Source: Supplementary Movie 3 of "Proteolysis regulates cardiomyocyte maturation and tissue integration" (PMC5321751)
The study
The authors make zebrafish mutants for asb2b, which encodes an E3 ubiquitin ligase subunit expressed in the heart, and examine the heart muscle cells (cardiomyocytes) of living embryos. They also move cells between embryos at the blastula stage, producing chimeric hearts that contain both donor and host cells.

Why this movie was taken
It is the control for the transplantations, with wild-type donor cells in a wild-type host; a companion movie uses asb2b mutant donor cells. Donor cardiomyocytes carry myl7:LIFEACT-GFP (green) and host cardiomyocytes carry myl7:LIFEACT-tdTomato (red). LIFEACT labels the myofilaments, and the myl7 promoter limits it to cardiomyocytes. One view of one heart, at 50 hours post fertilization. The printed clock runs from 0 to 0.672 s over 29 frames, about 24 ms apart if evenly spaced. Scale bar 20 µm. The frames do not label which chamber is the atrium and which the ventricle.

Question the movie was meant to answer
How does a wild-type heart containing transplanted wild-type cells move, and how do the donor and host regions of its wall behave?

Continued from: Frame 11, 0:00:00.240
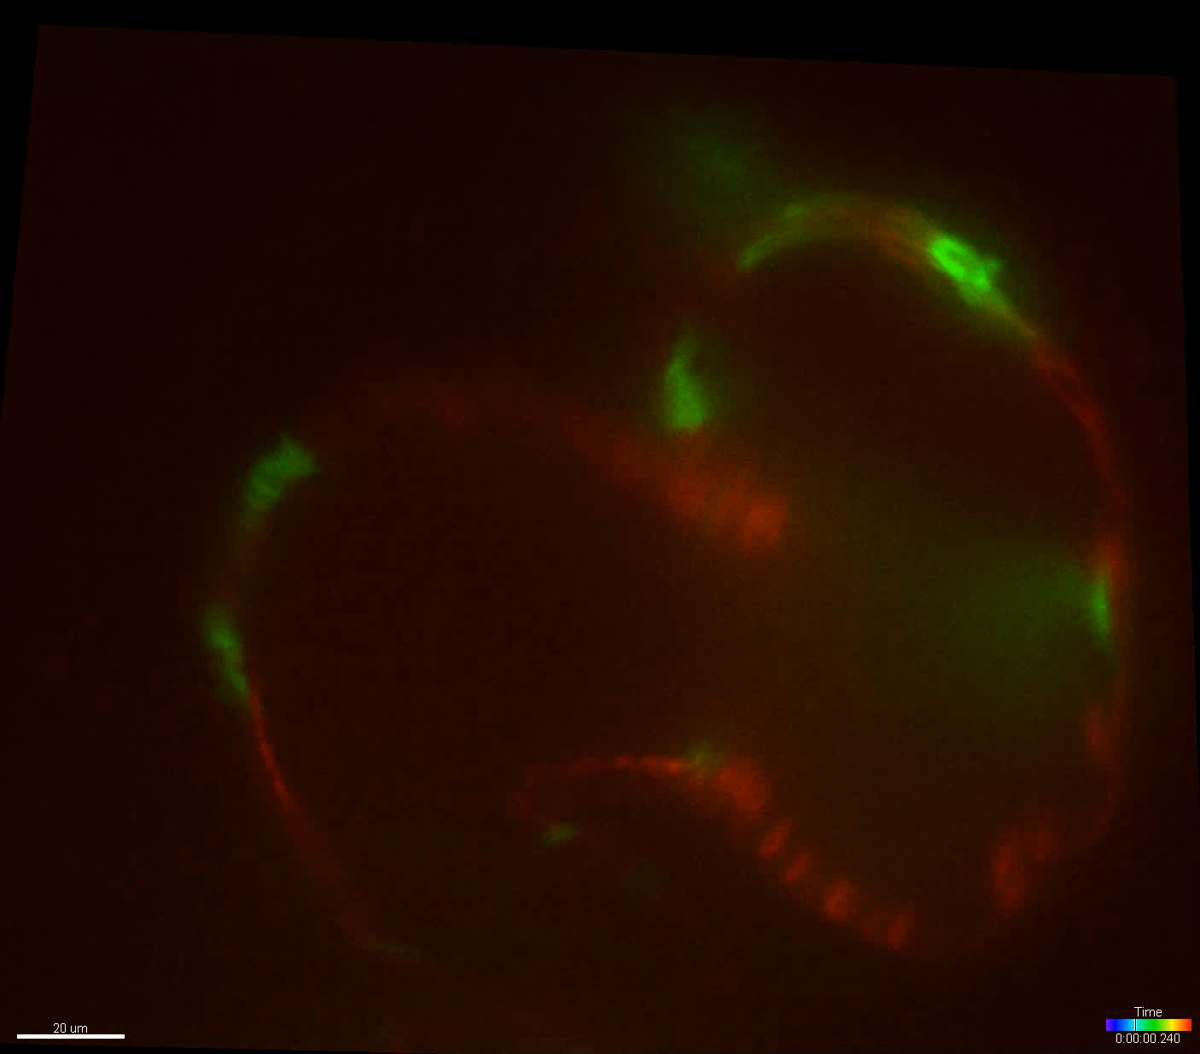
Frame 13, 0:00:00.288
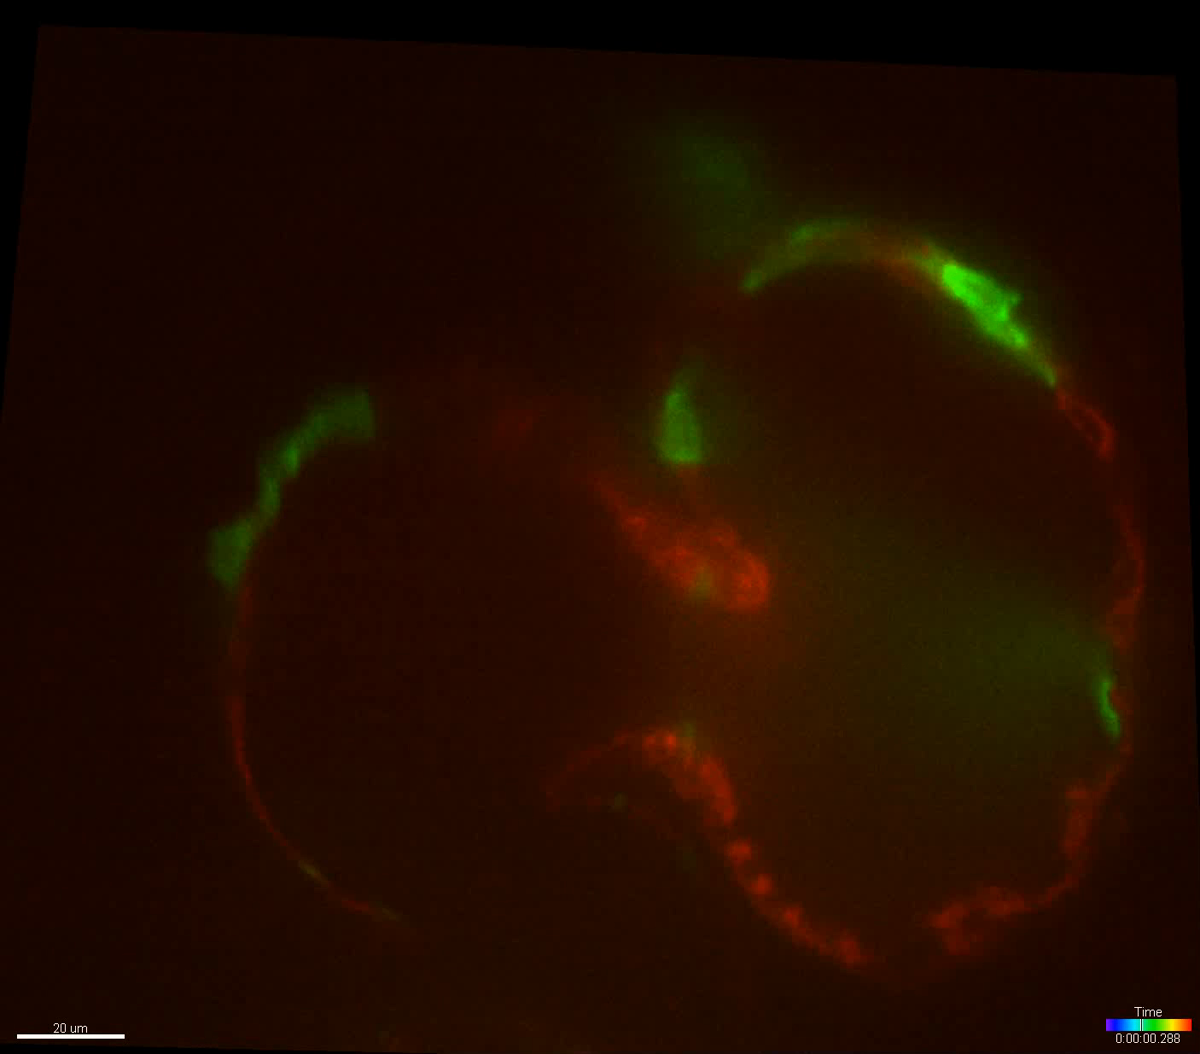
The atrium finishes its contraction and starts to relax, while the ventricle reaches the end of filling and the canal narrows. The atrial roof and outer wall move a further 5–10 µm inward in the first 24 ms, when the atrium is at its smallest, then spring back outward in the next. The canal's host-muscle lips approach from about 36 to 19 µm apart, mainly in the first 24 ms, and the lip nearer the outflow side gathers into a compact mass. Canal cardiomyocytes may be contracting after the atrium, although rotation could also bring the lips together; valve closure remains hidden.

Host myocardium opposite the donor-rich wall moves another 9 µm or so outward, slowing from the preceding surge. Thin, looped LIFEACT outlines appear along the outer wall, consistent with flattened, relaxed cells. The donor-rich wall shifts about 5 µm inward, so the ventricle partly translates rather than simply enlarging. The large donor patch lengthens further, and the small one slides about 20 µm along the wall with its host neighbours, supporting close mechanical coupling.

The two atrial donor patches draw together until only a narrow neck lies between them. This suggests that the wall between them shortened, although focus also changes.

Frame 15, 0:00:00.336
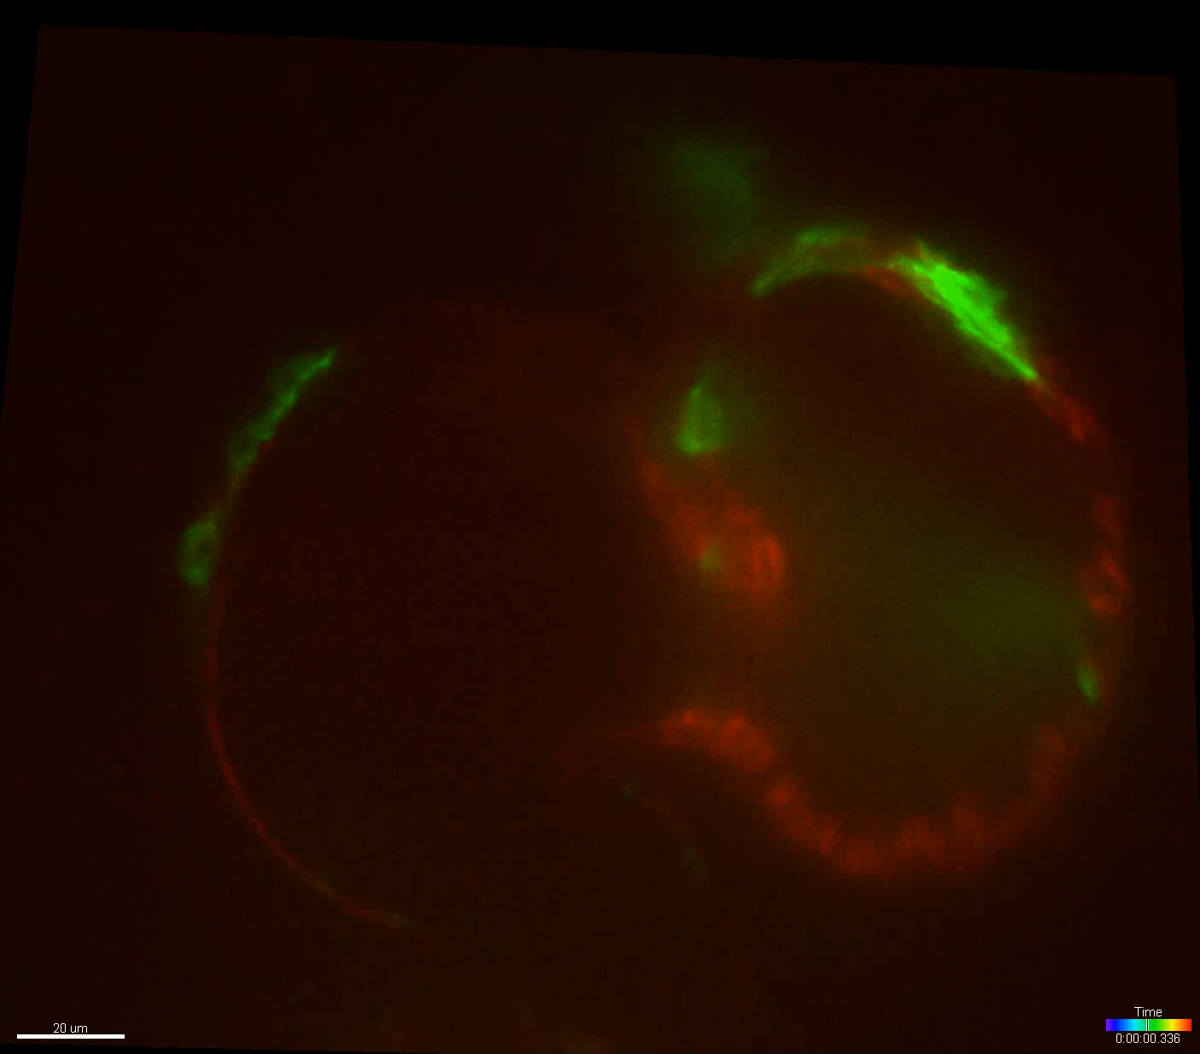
The ventricle has begun a second systole while the atrium relaxes and refills, so the chambers complete an alternating cycle. Ventricular shortening starts about 100 ms after the atrium's, consistent with slowed conduction through the canal. The two ventricular onsets are roughly 0.27–0.29 s apart, or just over 200 beats per minute if the clock is real time.

Host myocardium opposite the donor-rich wall moves inward about 9–10 µm in each 24 ms step. Its separated cells crowd into a thicker, continuous band, as expected when sarcomeres shorten, though blur adds some width. The small donor patch moves about 6 µm inward with nearby host muscle. The large patch again shifts only about 3 µm at its lower end; its bundles spread and sharpen without clear shortening, repeating the previous beat's unevenness.

The atrial roof moves about 12 µm outward and the outer wall about 4–5 µm. The donor patch lengthens by perhaps a quarter and thins between cells but stays linked, suggesting passive stretch, with some contribution from focus. The canal's lips move about 5–7 µm toward the outflow side and the ventricle, keeping their centres equally far apart.

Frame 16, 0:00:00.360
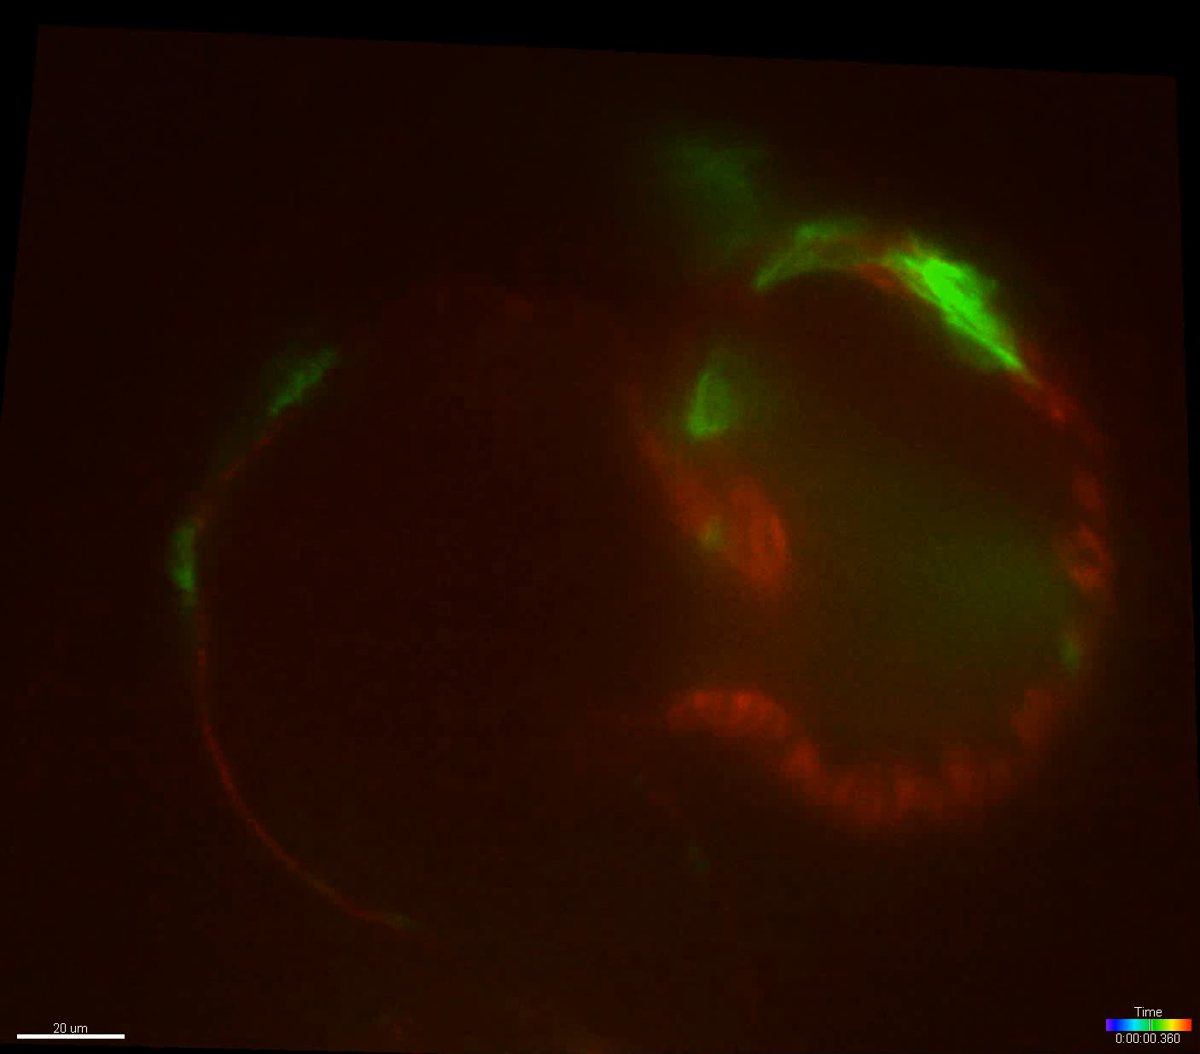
Ventricular systole continues near its fastest rate. Host myocardium opposite the donor-rich wall moves about another 9 µm inward in 24 ms, with no clear slowing yet. Its cardiomyocytes, and those of the nearby canal lip, now stand out as short, closely packed blocks, as expected when sarcomeres shorten and cells thicken. The small outer donor patch moves roughly 6–7 µm inward and along the wall with its host neighbours; its fading is probably loss of focus. The large donor patch moves only about 2 µm and looks slightly more compact, so the uneven contraction recurs and again fits local tethering.

Both canal lips shift a few micrometres toward the outflow side, keeping a similar gap.

The atrium is still refilling: its outer wall bulges about 2 µm, one donor cell flattens against it, and thin host muscle spans a widened interval between donor patches. They are therefore probably separate patches linked by host muscle, although focus also contributes.

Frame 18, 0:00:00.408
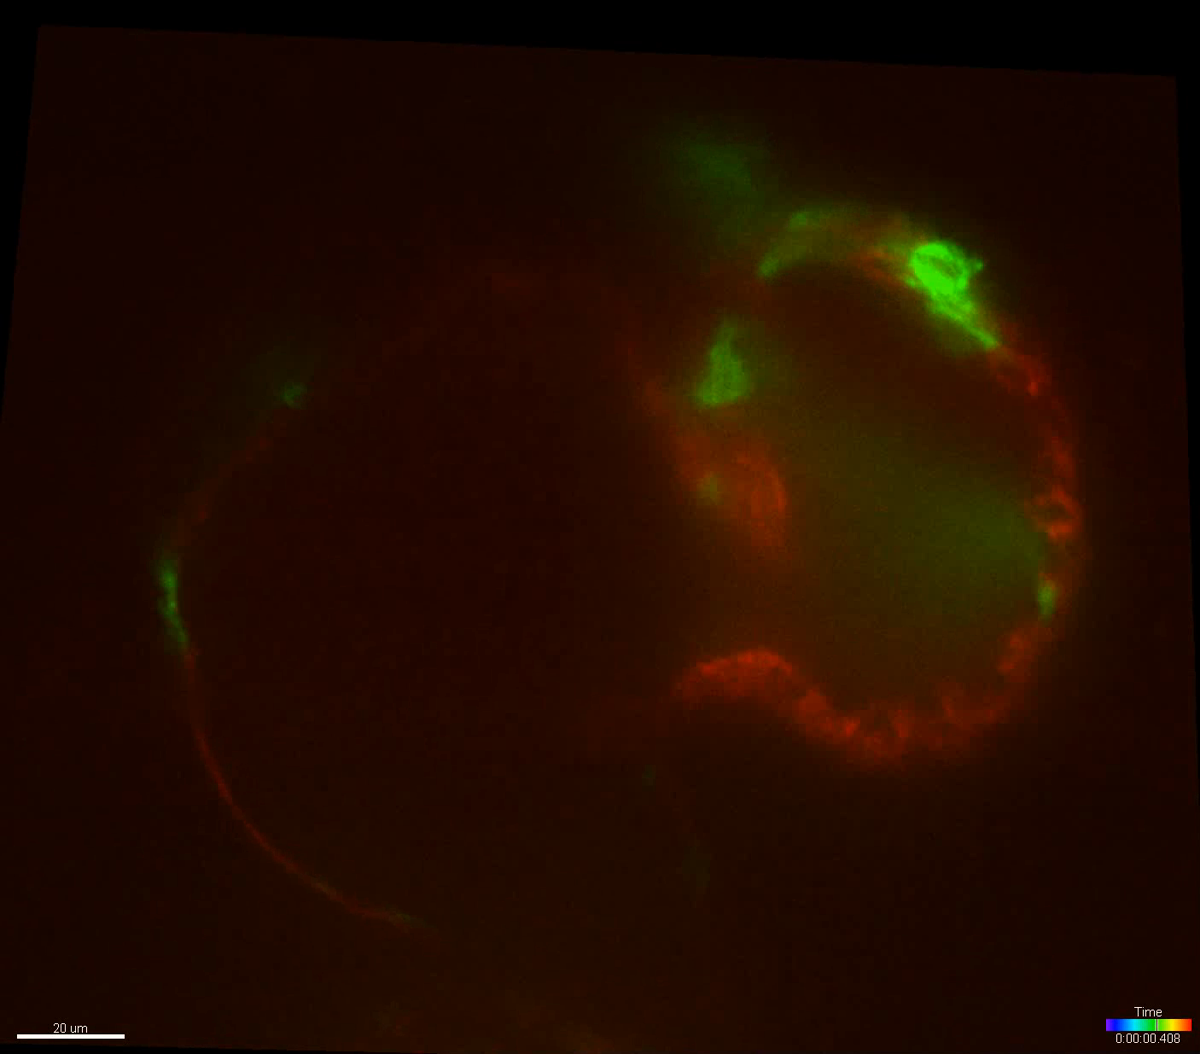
The ventricle continues ejecting but has begun to slow, at about the same point after onset as in the first beat. Host myocardium opposite the donor-rich wall moves roughly 8 µm inward, then about 5 µm in the next 24 ms, probably as sarcomeres approach their shortest working length and activation wanes. Host cells on the outer wall crowd closer together, and the small donor patch travels about 10 µm with the adjacent host cell, consistent with close coupling.

The large donor patch now shortens by roughly a quarter, mostly from the end joined to outer-wall host muscle, while its filaments form a looped, compact outline. Rotation may contribute, but repetition late in systole strengthens the case for active donor contraction, which I had downgraded.

Both canal lips and the donor patch beyond one of them move about 7 µm toward the outflow side, drawing the atrial floor along. The atrium still fills: its remaining sharp donor patch thins, slides and bulges outward 2–3 µm, while the other leaves focus, as last beat.

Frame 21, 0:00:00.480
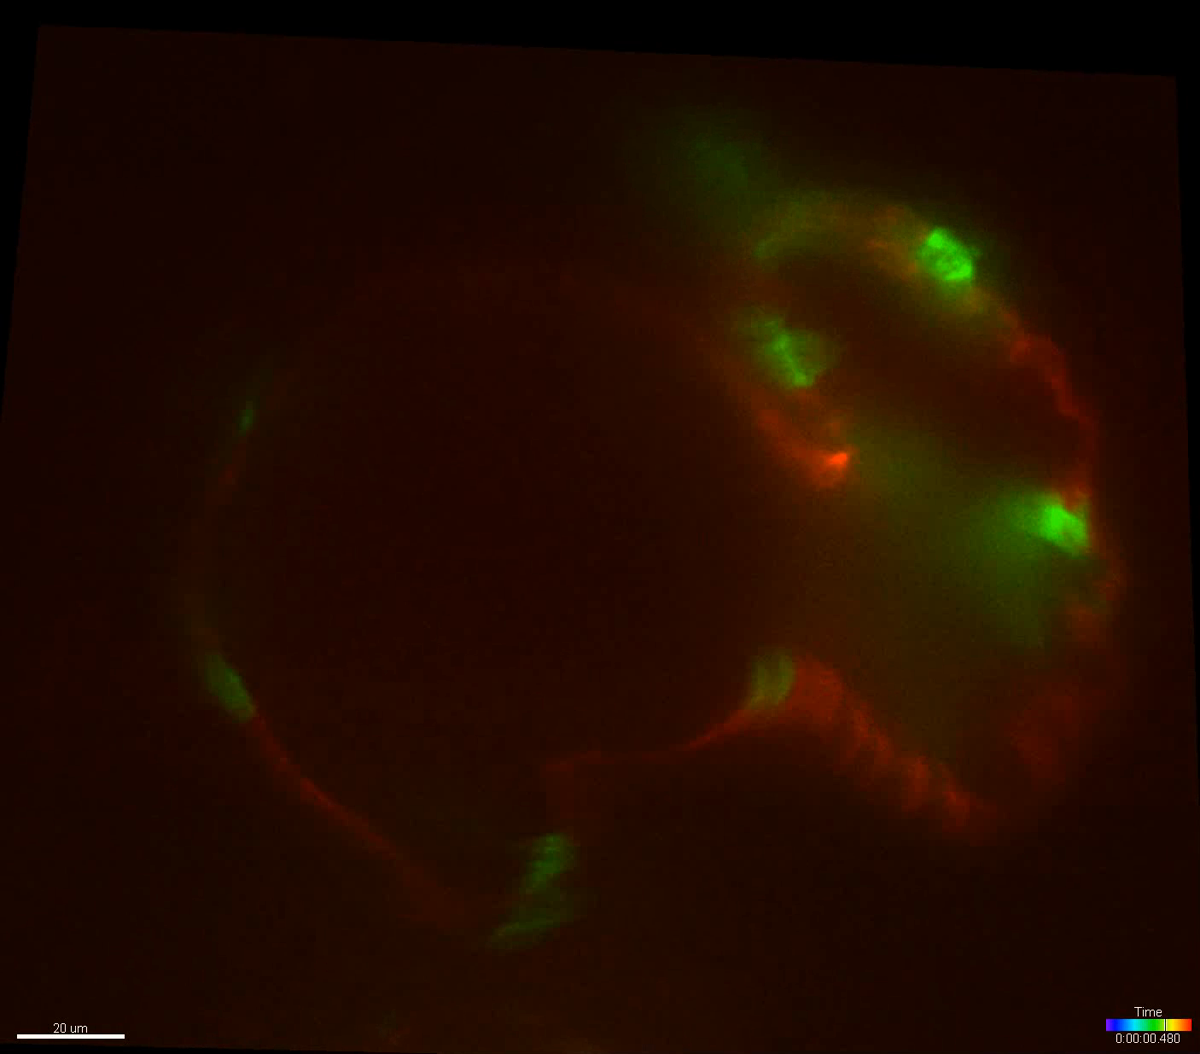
The ventricle finishes ejecting and relaxes as the next atrial contraction begins, so the sequence repeats with donor and host muscle in step. Host myocardium opposite the donor-rich wall is nearly still for 24 ms, then recoils about 6 µm per step, and its cells smear in the last. The outer wall follows by 5–6 µm, probably as crossbridges detach. The small outer donor patch slides about 14 µm along it and enlarges, repeating last beat's slide and shift into focus. The large patch stays compact as its tail blurs, so its shortening remains ambiguous.

The canal's lips move toward the ventricle and separate from roughly 18 to 32 µm, with donor cells now visible at both; atrial host muscle stretches into a strand again.

The atrial donor patch first slides along the wall, then moves about 9 µm inward with host muscle in the final 24 ms, looking thicker, consistent with contraction or rotation. This comes about 0.26 s after the matching stroke, close to the ventricular interval, so the chambers remain coupled one-to-one.

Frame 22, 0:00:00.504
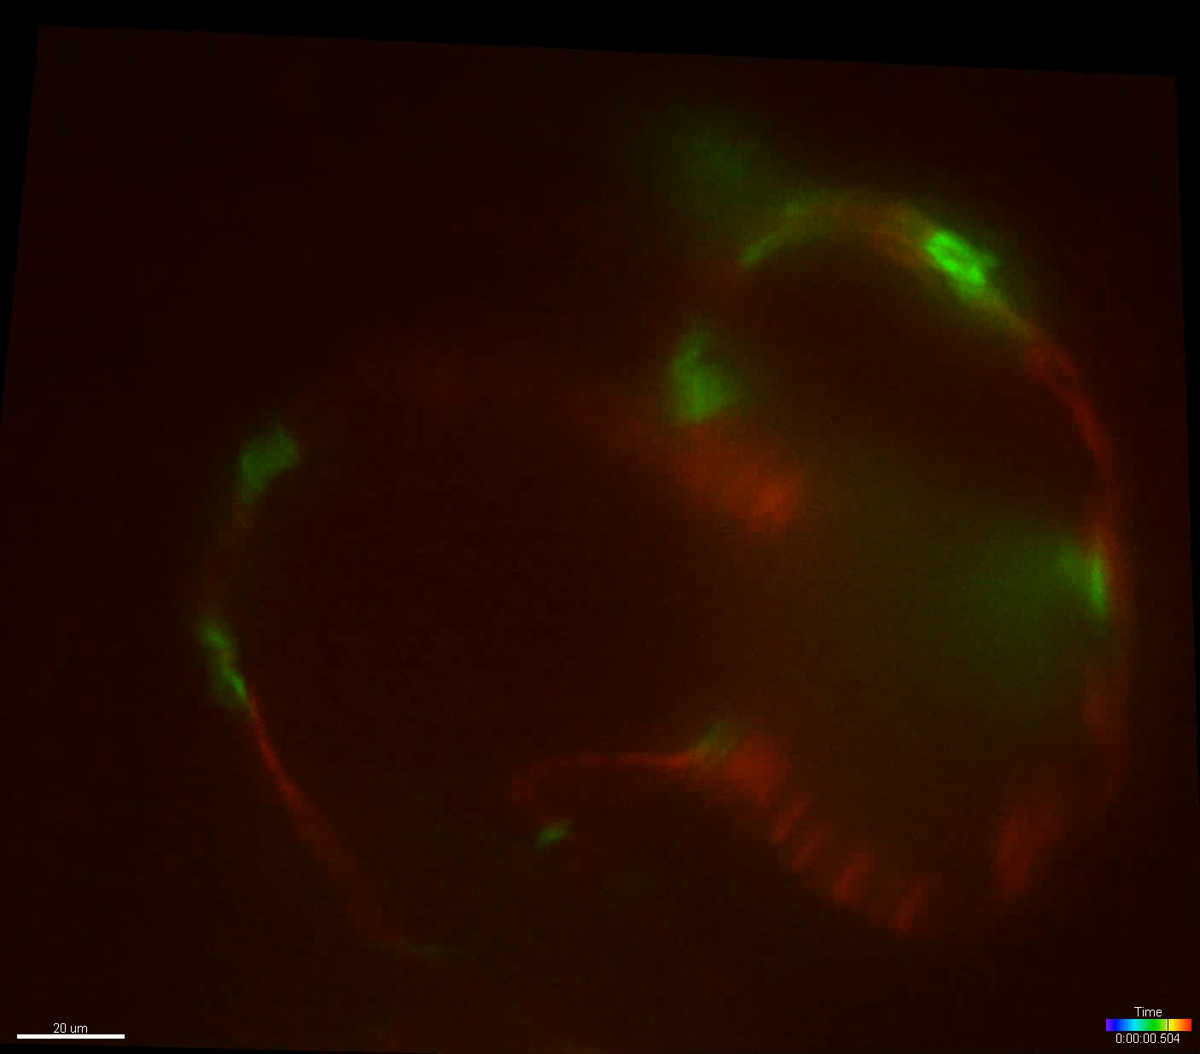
Atrial emptying coincides with the fastest part of ventricular filling, repeating the stroke seen 0.264 s earlier. The atrial roof sweeps about 17 µm inward, the largest atrial movement. Both canal lips swing about 14–17 µm back toward the atrium while their gap widens a little, and the donor cells at each lip travel with the adjoining host muscle. Atrial shortening and ventricular recoil probably both contribute.

Host myocardium opposite the donor-rich wall moves roughly 15 µm outward. Its crowded band opens into separate, spaced cells, as expected when relaxed muscle lengthens, although motion blur shapes their streaks. The outer wall becomes thin and smooth as its small donor patch slides about 11–14 µm along it and flattens. The large donor patch lengthens by roughly a quarter along the wall, again suggesting that donor cells yield with the host, with rotation still possible.

The atrium's far donor patch moves about 9 µm inward, its enlargement probably reflecting focus, but the lower wall shifts outward, so the chamber also rotates or translates. Dim host muscle now separates the two atrial donor patches, favouring distinct patches.

